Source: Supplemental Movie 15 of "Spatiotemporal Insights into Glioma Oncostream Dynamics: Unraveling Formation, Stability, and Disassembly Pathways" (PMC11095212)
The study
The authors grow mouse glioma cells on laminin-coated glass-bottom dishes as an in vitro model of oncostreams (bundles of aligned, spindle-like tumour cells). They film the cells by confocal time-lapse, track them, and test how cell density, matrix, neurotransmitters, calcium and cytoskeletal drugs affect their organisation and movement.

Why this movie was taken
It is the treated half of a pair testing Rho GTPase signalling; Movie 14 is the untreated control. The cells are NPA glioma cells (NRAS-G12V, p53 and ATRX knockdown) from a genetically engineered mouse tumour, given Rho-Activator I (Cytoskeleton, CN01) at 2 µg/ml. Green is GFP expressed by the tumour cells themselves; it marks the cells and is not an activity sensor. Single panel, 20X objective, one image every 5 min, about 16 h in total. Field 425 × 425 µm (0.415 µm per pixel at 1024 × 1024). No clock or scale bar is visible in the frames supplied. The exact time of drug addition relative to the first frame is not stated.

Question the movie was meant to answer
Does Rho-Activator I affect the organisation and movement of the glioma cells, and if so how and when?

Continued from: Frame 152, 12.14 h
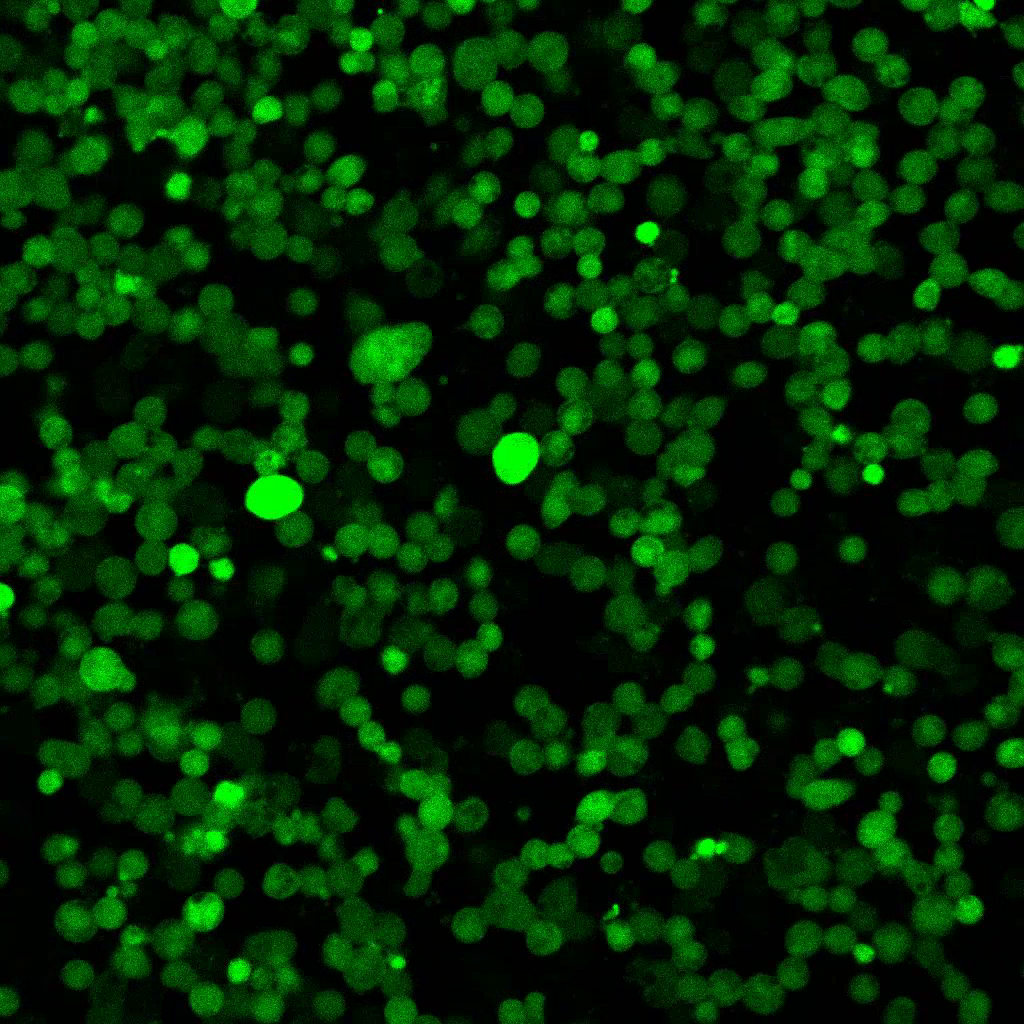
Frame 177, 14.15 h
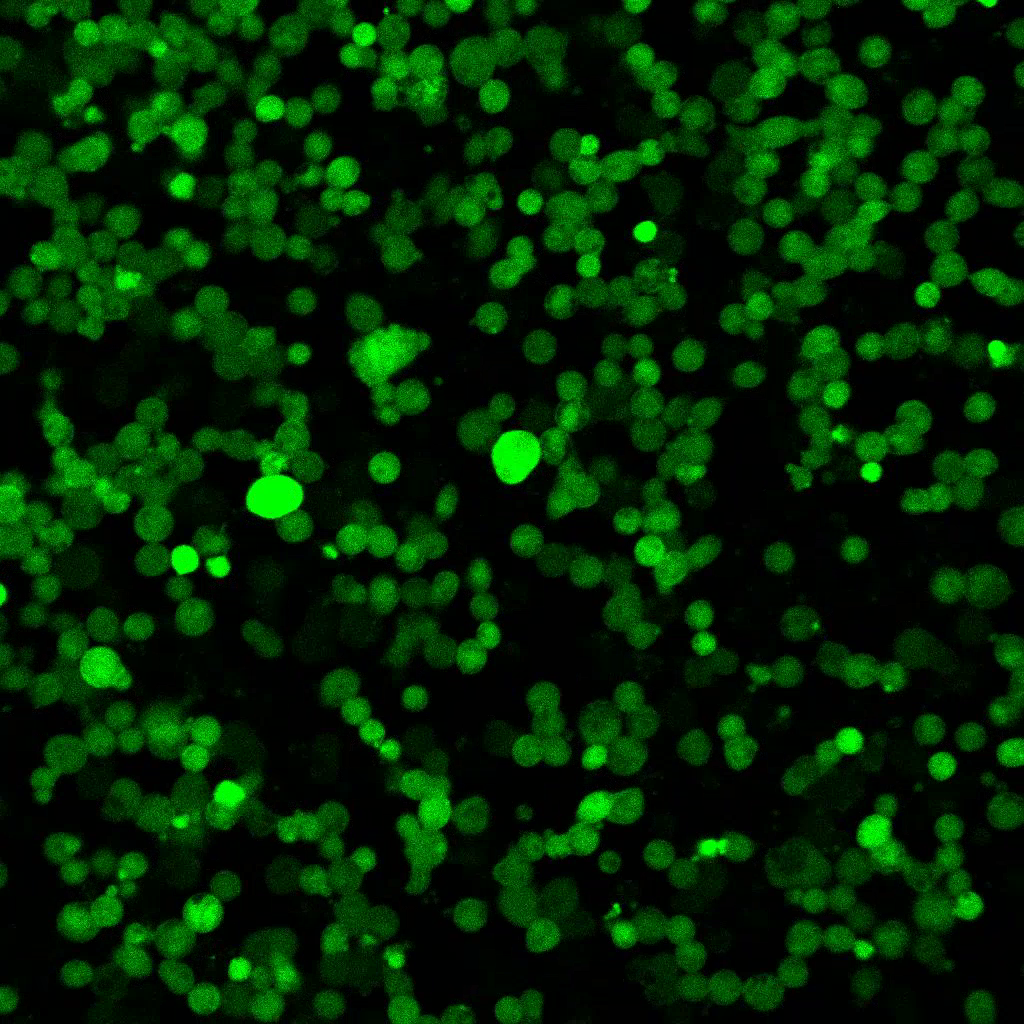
The sheet has almost no shape left to lose, and cell deterioration and loss now dominate. The large, formerly flat cell above centre changes from a smooth oval to a lumpy body with a side lobe, its margin already irregular by about 12.5 h. Cortical blebbing would fit, since high ROCK-driven tension can tear the membrane from its actin cortex, but early apoptosis would look similar. Holding out longest therefore did not protect it.

In the lower left, the knobbly cluster keeps rearranging until 13.83 h, then leaves only a small bright remnant by 14.15 h, supporting apoptotic fragmentation. A bright disc left of the lower centre is intact until about 14.0 h, ragged at 14.07 h, and down to about a third of its GFP at 14.15 h without moving, so it is more likely rupturing than detaching. Faint outlines elsewhere in the lower left keep the footprint of former discs, probably cells that have already leaked their GFP. At the right edge, another bright cell becomes uneven and lobed.

The two brightest cells and the bead-like rows barely shift, and cells that can be followed move only about 1 µm in these two hours, without clear re-spreading. Arrest appears lasting here, yet accumulating damage makes failing viability as plausible a cause as sustained Rho activity.

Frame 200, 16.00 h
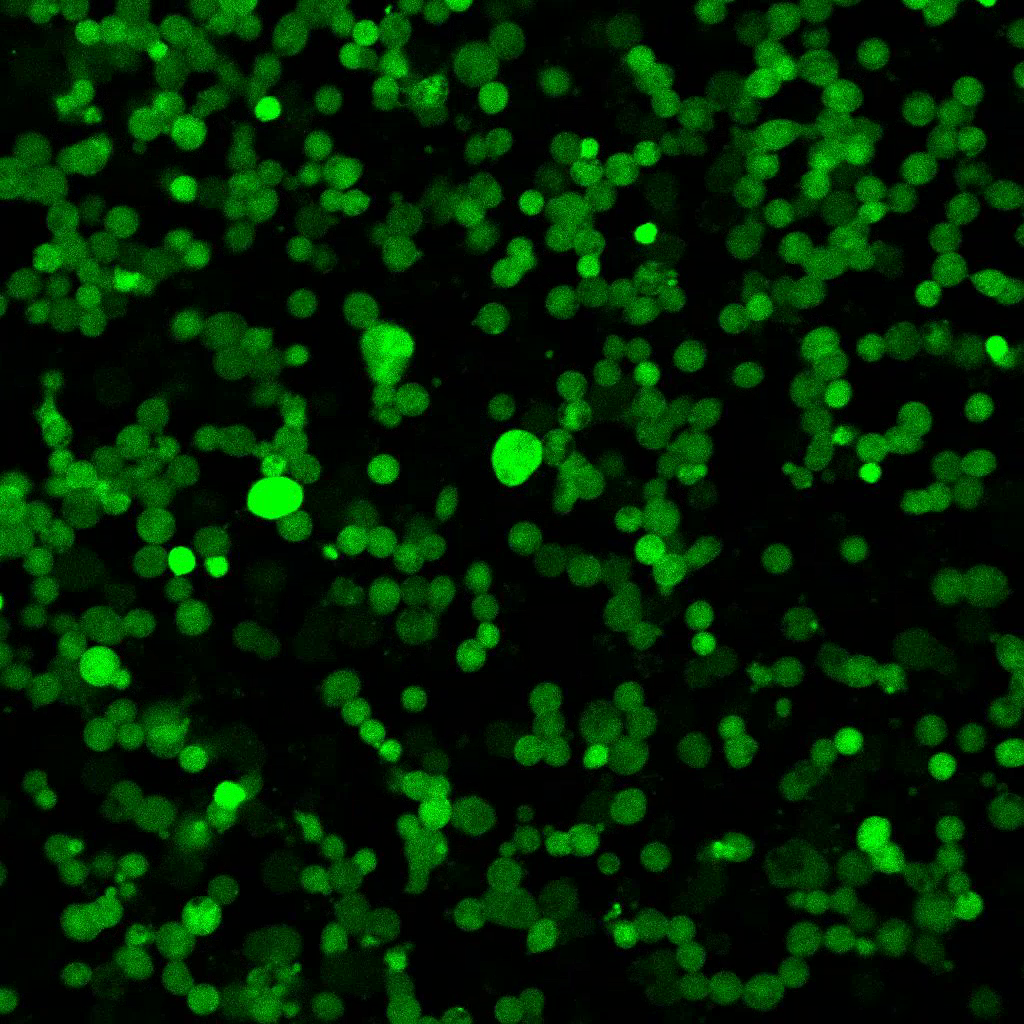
The sheet ends rounded and largely arrested, although some cells can still remodel their surfaces. The large, formerly flat cell above centre first becomes knobbly around much of its margin, until about 15 h, then draws in its lobes and becomes a smooth pear-shaped body instead of fragmenting. This weakens my suggestion of early apoptosis and favours reversible blebbing or late retraction under cortical tension, though it does not prove long-term viability. Below centre, one of the last irregular cells becomes a disc by 15.12 h.

Loss continues by different routes. The dim disc beside the bright central cell fades gradually and is gone by 15.68 h, fitting GFP leakage or slow lifting. A small bright disc in the lower left persists until 15.20 h, loses about two thirds of its GFP within 5 min and is nearly gone by 15.36 h, fitting sudden membrane rupture, although detachment is possible.

The bead-like rows stay in place without clear re-spreading. GFP-covered area ends near 38% of the field, whereas the untreated dish (Movie 14) stays a nearly closed sheet of moving spindles for the same 16 h, so the collapse is not simply a product of time or imaging. Sustained Rho–ROCK contractility could explain the lost polarity and movement, but only viability tests, washout or ROCK inhibition could separate it from toxicity.

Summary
These glioma cells begin as a crowded, aligned sheet of spindles. In such sheets, crawling depends on protrusion, integrin grip on laminin and RhoA–ROCK-driven rear retraction, while elongated neighbours steer one another by contact. Here that balance fails. Bare substrate jumps from about 9 to 13% of the field in the first 5 min, as spindles shorten, then holds while rounding continues. By 2.17 h much of the lower half has rounded, while the oblique bundles of the upper right keep more of their order. Most give way by about 4 h, and by 8.12 h nearly all cells are discs near their old neighbours. A large flat cell above centre resists until about 10–12 h. GFP-covered area falls from 89% of the field to 60% at 8.12 h, mainly as cells draw in, and to 38% at 16.00 h, as cells are also lost. From about 1 h some cells bleb; some of these smooth into discs that keep their GFP, whereas others fragment. Later, several discs lose their GFP in place within 5–30 min, which fits membrane rupture. Cortical tension outpacing adhesion would explain the rounding, and lost polarity the arrest. Neither tension nor adhesion was measured, and the deaths suggest that toxicity contributes.

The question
Largely yes for whether and when, not for why. In the dish given CN01, the cells lose oncostream-like order and sustained crawling: local alignment falls steadily until about 7 h, and the typical drift of patches of the sheet falls from 2–3 µm/h to under 1 µm/h. Followed cells shift only about 3 µm between 8.12 and 16.00 h, without clear re-spreading. The untreated dish (Movie 14) stays about 90% covered and aligned, with patches drifting at 3–4 µm/h throughout; it contains some blebbing and fragmenting cells too, so a little death is background. The Rho-inhibitor dish (Movie 16) also stays spread. The collapse therefore goes with the treatment, although each condition is one dish and handling may differ. The "when" is relative to the first frame, not to drug addition. The movie does not prove that Rho caused this: CN01 is calpeptin-based, so calpain inhibition or toxicity remains possible. A viability dye, a Rho activity reporter, and ROCK-inhibitor rescue or washout are needed.

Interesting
First, the oblique bundles keep their shape longer than the lower half, losing about a third of their regional alignment by 2.17 h against about half. They also begin more crowded, so density, shared tension along aligned neighbours, or local adhesion might explain it. I am moderately sure of the delay and unsure of its cause. Sparse versus aligned cultures on patterned laminin, with traction microscopy, would test it.

Second, the large flat cell above centre retracts hours after most others, then turns lumpy from about 12.5 h, is knobbly around much of its margin until about 15 h, and smooths again by 16.00 h. Greater adhesive area or polyploidy, plausible after p53 loss, could explain its resistance; reversible blebbing could explain the knobs. I am confident of the sequence, but it is one cell. Paxillin, DNA and membrane reporters across many large cells would help.

Third, rounded cells persist as bead-like rows below centre. Residual cell–cell junctions or matrix tethers may hold them after polarity is lost. I am fairly sure they persist, less sure why. N-cadherin imaging, calcium chelation and gentle flow could distinguish these.

